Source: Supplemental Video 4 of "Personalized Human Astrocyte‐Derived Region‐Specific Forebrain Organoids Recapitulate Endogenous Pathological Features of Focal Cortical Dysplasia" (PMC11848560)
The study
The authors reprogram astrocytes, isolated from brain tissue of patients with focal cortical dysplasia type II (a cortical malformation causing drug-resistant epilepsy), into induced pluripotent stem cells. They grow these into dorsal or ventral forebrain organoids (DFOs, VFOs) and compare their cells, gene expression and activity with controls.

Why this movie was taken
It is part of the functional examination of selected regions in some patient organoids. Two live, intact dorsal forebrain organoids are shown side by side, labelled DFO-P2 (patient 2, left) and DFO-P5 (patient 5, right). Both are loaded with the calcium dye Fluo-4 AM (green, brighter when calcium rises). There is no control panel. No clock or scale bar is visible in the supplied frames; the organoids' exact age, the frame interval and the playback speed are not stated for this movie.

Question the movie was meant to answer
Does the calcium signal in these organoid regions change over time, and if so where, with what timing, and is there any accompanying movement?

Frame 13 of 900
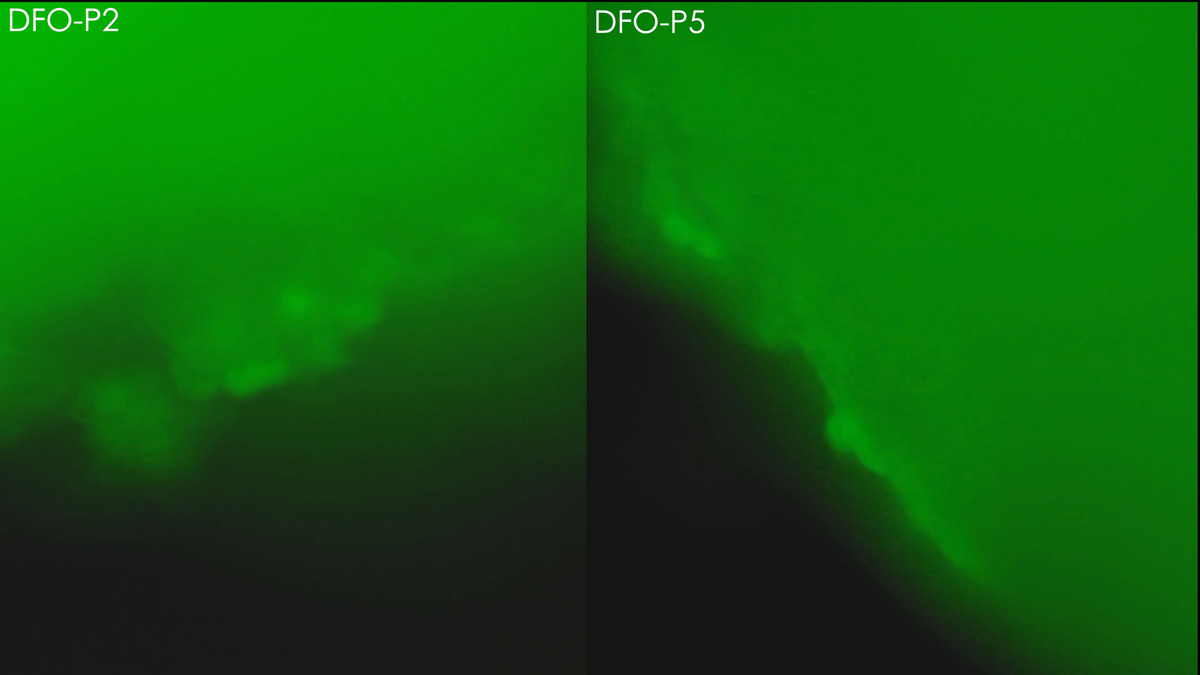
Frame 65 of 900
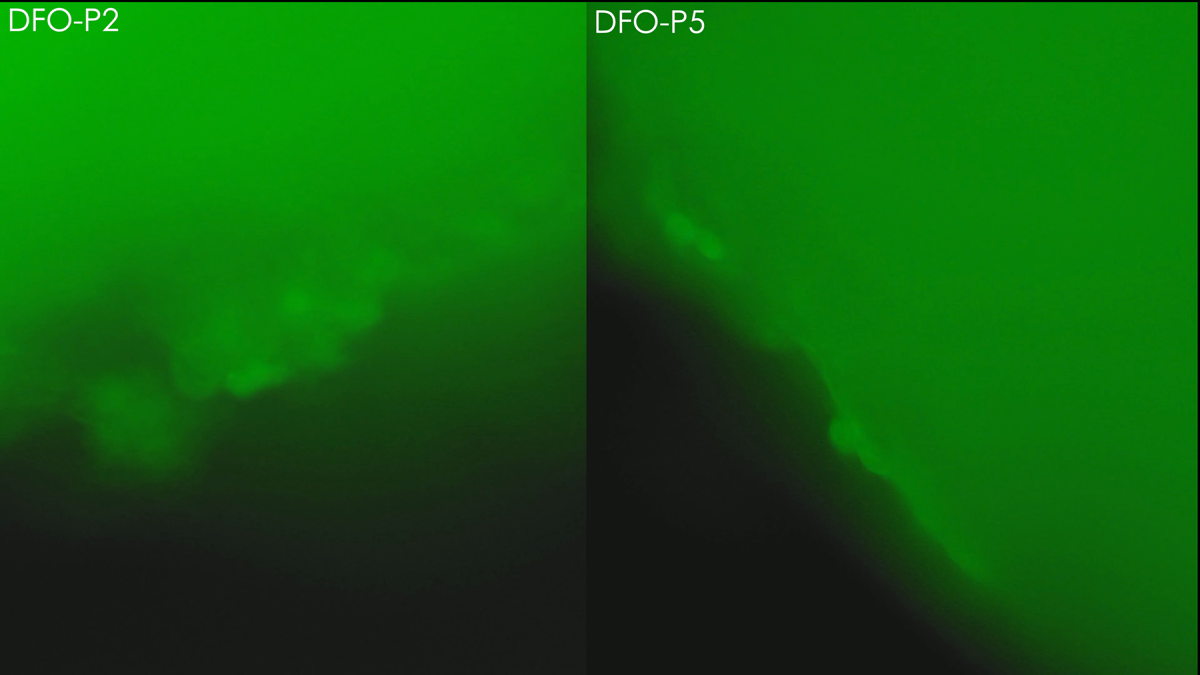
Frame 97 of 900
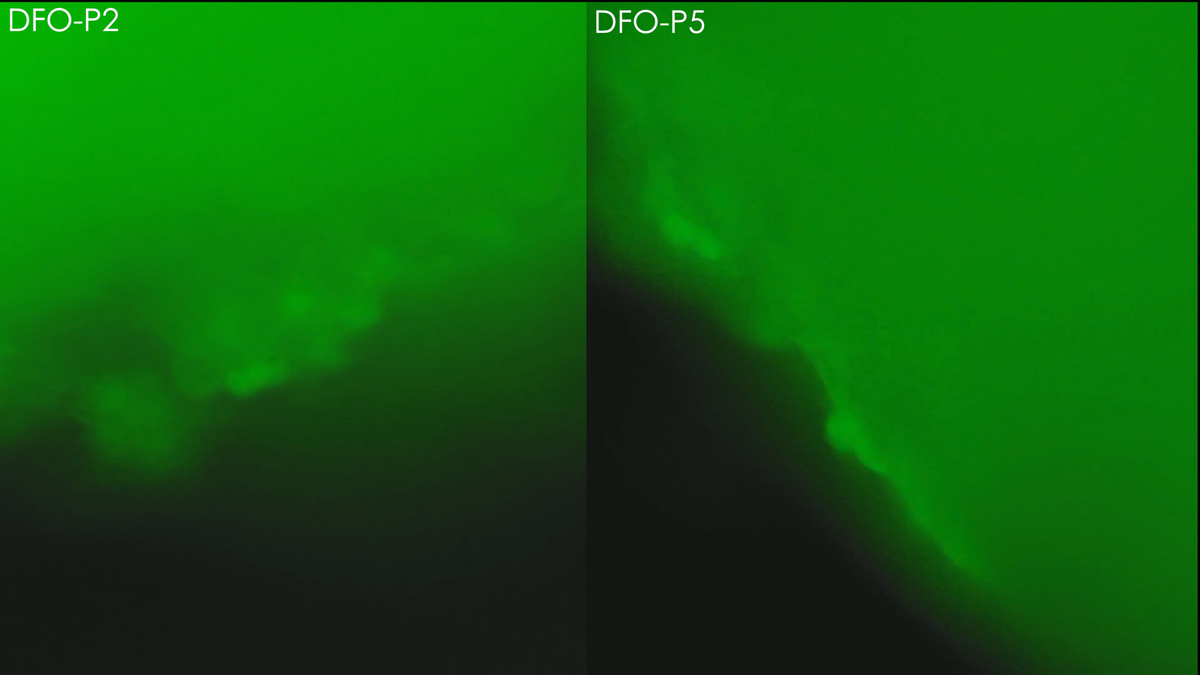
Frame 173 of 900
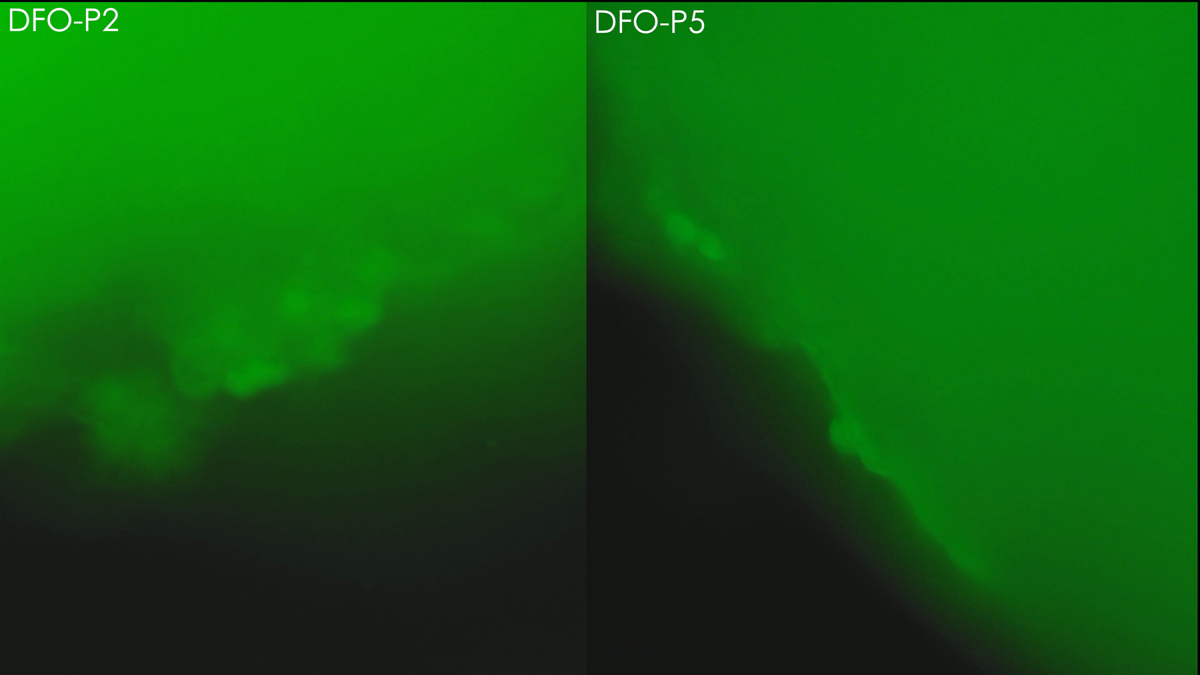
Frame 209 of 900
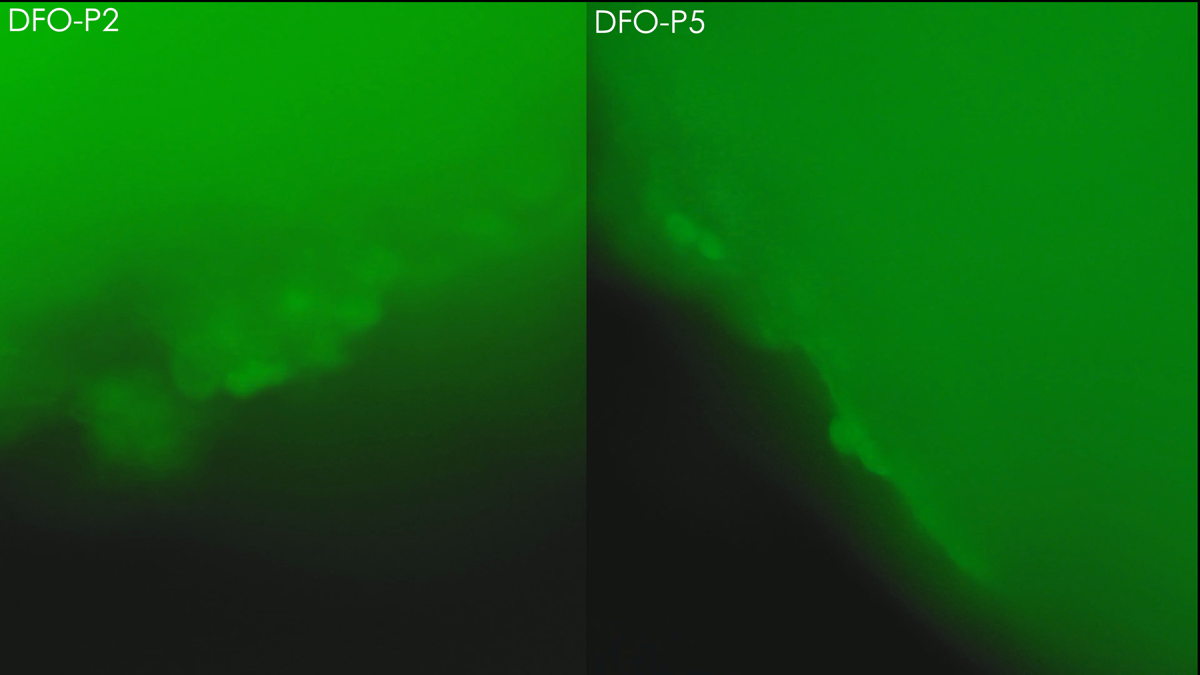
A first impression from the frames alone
Marginal patches of dorsal forebrain organoids show excitation-contraction-like behaviour. Seen: every shared calcium transient in both organoids comes with a small, reversible displacement. In P2 the movement peaks a few frames after calcium and drags a neighbour that shows no calcium change. In P5 the single body moves toward the paired bodies and is back before calcium clears, and at 727 the rim between them shortens by roughly 2%. Established: neuronal bursting does not normally produce tissue movement on this scale, whereas in muscle calcium rises before shortening. Inference: contractile off-target cells (cardiac, skeletal or smooth muscle-like, or mesenchymal) are a serious candidate. If so, the recordings would not be evidence of epileptiform neuronal activity. Contractile glia or progenitors are not excluded.

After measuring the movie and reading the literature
Brain organoid patches beat like heart muscle
Small patches on the edge of two patient-derived brain organoids twitch with every calcium flash (38 of 38 scored), most likely because, as the source paper itself reports, they contain beating heart-muscle-like cells.

No inhibitor or stain was applied to these patches in the material I could read, so muscle as the cause is inferred, and the counts concern two organoids only.

What is seen is strong. Two marginal patches flash with calcium and move. In P2, 14 of 14 complete transients move the cluster by about 4 px, and in P5, 24 of 24 move the single body by about 4.3 px; every one exceeds the largest displacement in quiet windows. In P2 movement follows calcium in 14 of 14 beats, by about 1.6 frames at half-rise and 4 at peak. In P5 the distance between the bodies shortens at 24 of 24 beats, by about 1.5%, and at frame 727 by 1.6-1.9%; position recovers before calcium. Each panel is still when the other beats, so this is not a shared encoding effect.

Some results go the other way. P5 does not show calcium first: the single body lags by 0.2 frames, the pair leads by 0.2, both below the two-frame sampling. The P2 lump moves with cluster beats while not brightening, but only 10 of 14 movements exceed its quiet maximum. Six weak P2 movements come without cluster calcium, so the lump may not be dragged by the cluster alone. A second hidden focus is possible, since residual movements recur about every 52 frames, but ten of the 17 overlap beats, the clean six are not significantly periodic (p = 0.20), and no calcium source was found.

Calcium with directed, reversible shortening is what muscle does; neurons do not normally move tissue on this scale (established knowledge). The paper says the same. Section 2.6 describes heterotopic neuro-cardioids, reports beating in about 16.6% of P2 and P5 organoids and cites this movie. Figure 5D-G plots the calcium traces, with cardiac-type firing and cardiac genes alongside. In Video 3, three of four patient panels twitch in brightfield without dye; the fourth, VFO-P2 day 42, did not in my tracking. Four neuronal or control fields in Videos 1 and 2 gave no twitches, though slow sampling weakens that.

The first reader's worry about epileptiform claims does not apply to this movie; those rest on Figure 4 and other recordings. MUSCLEMOTION already measures cardiac contraction from movies. Left as new are the P2 lag, the shortening and an unproven second mover; Figures S9 and S10 could not be opened. The finding is real, well interpreted and already in print, so interest is low.

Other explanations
1) Skeletal or smooth muscle: also predicts coupled shortening; the reported cardiac gene set and MEA favour cardiac, but no stain of this patch. About 8%; not excluded.
2) Contractile glia, progenitors or mesenchyme: usually slower (established knowledge); here motion rises within a few frames. About 4%; test needed is a myosin inhibitor plus markers, not run.
3) Neuronal bursting with swelling or optical shift: does not predict 4 px directed motion at 38/38 beats or twitching without dye. About 2%; TTX test not run.
4) Pure artefact (stage, codec, brightness-biased tracking): panels independent, lump moves without brightening. About 1%; brightness bias could still shift single lags by about a frame.
5) Extra P2 movements: second contractile focus out of focus or field (about 55%) versus weak contractions of the cluster itself, tracking noise or other causes (about 45%). For: different direction from beats, residual timing similar with four template choices. Against: clean events not periodic (p = 0.20), no calcium source (best block 0.81 against null 95% 2.56).

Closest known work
PMC11848560 (source; text passages and figures opened): same movie, same conclusion. Left as new is only measurement (P2 lag, 1.5% P5 shortening, possible second P2 mover). PMC5805275 (MUSCLEMOTION; passages opened): quantifies cardiomyocyte and cardiac-organoid contraction from movies and shows contraction delayed after the action potential; same kind of measurement, but purpose-made cardiac cells and voltage, not heterotopic tissue in brain organoids. PMC5618030 (not opened, abstract only): optical tracking of beating in cardiac organoids. PMC8140076 (not opened, abstract only): human gastruloids co-developing neurons with mesendoderm by design. No other open paper with beating tissue in forebrain organoids turned up in 9 searches; that is weak evidence of absence.

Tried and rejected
First tracking attempt failed on a library argument. Shared-panel codec artefact rejected by cross-panel event averages. The far P2 rim drifted by about 1 px in x, so was unusable as a static reference. Calcium search for the extra P2 movements found nothing above null; the same measure gives 15-18 grey levels at cluster beats. Periodicity of six clean events not significant. P5 onset order unresolved and opposite in sign between bodies. VFO-P2 d42 negative; Video 6 tracking failed.

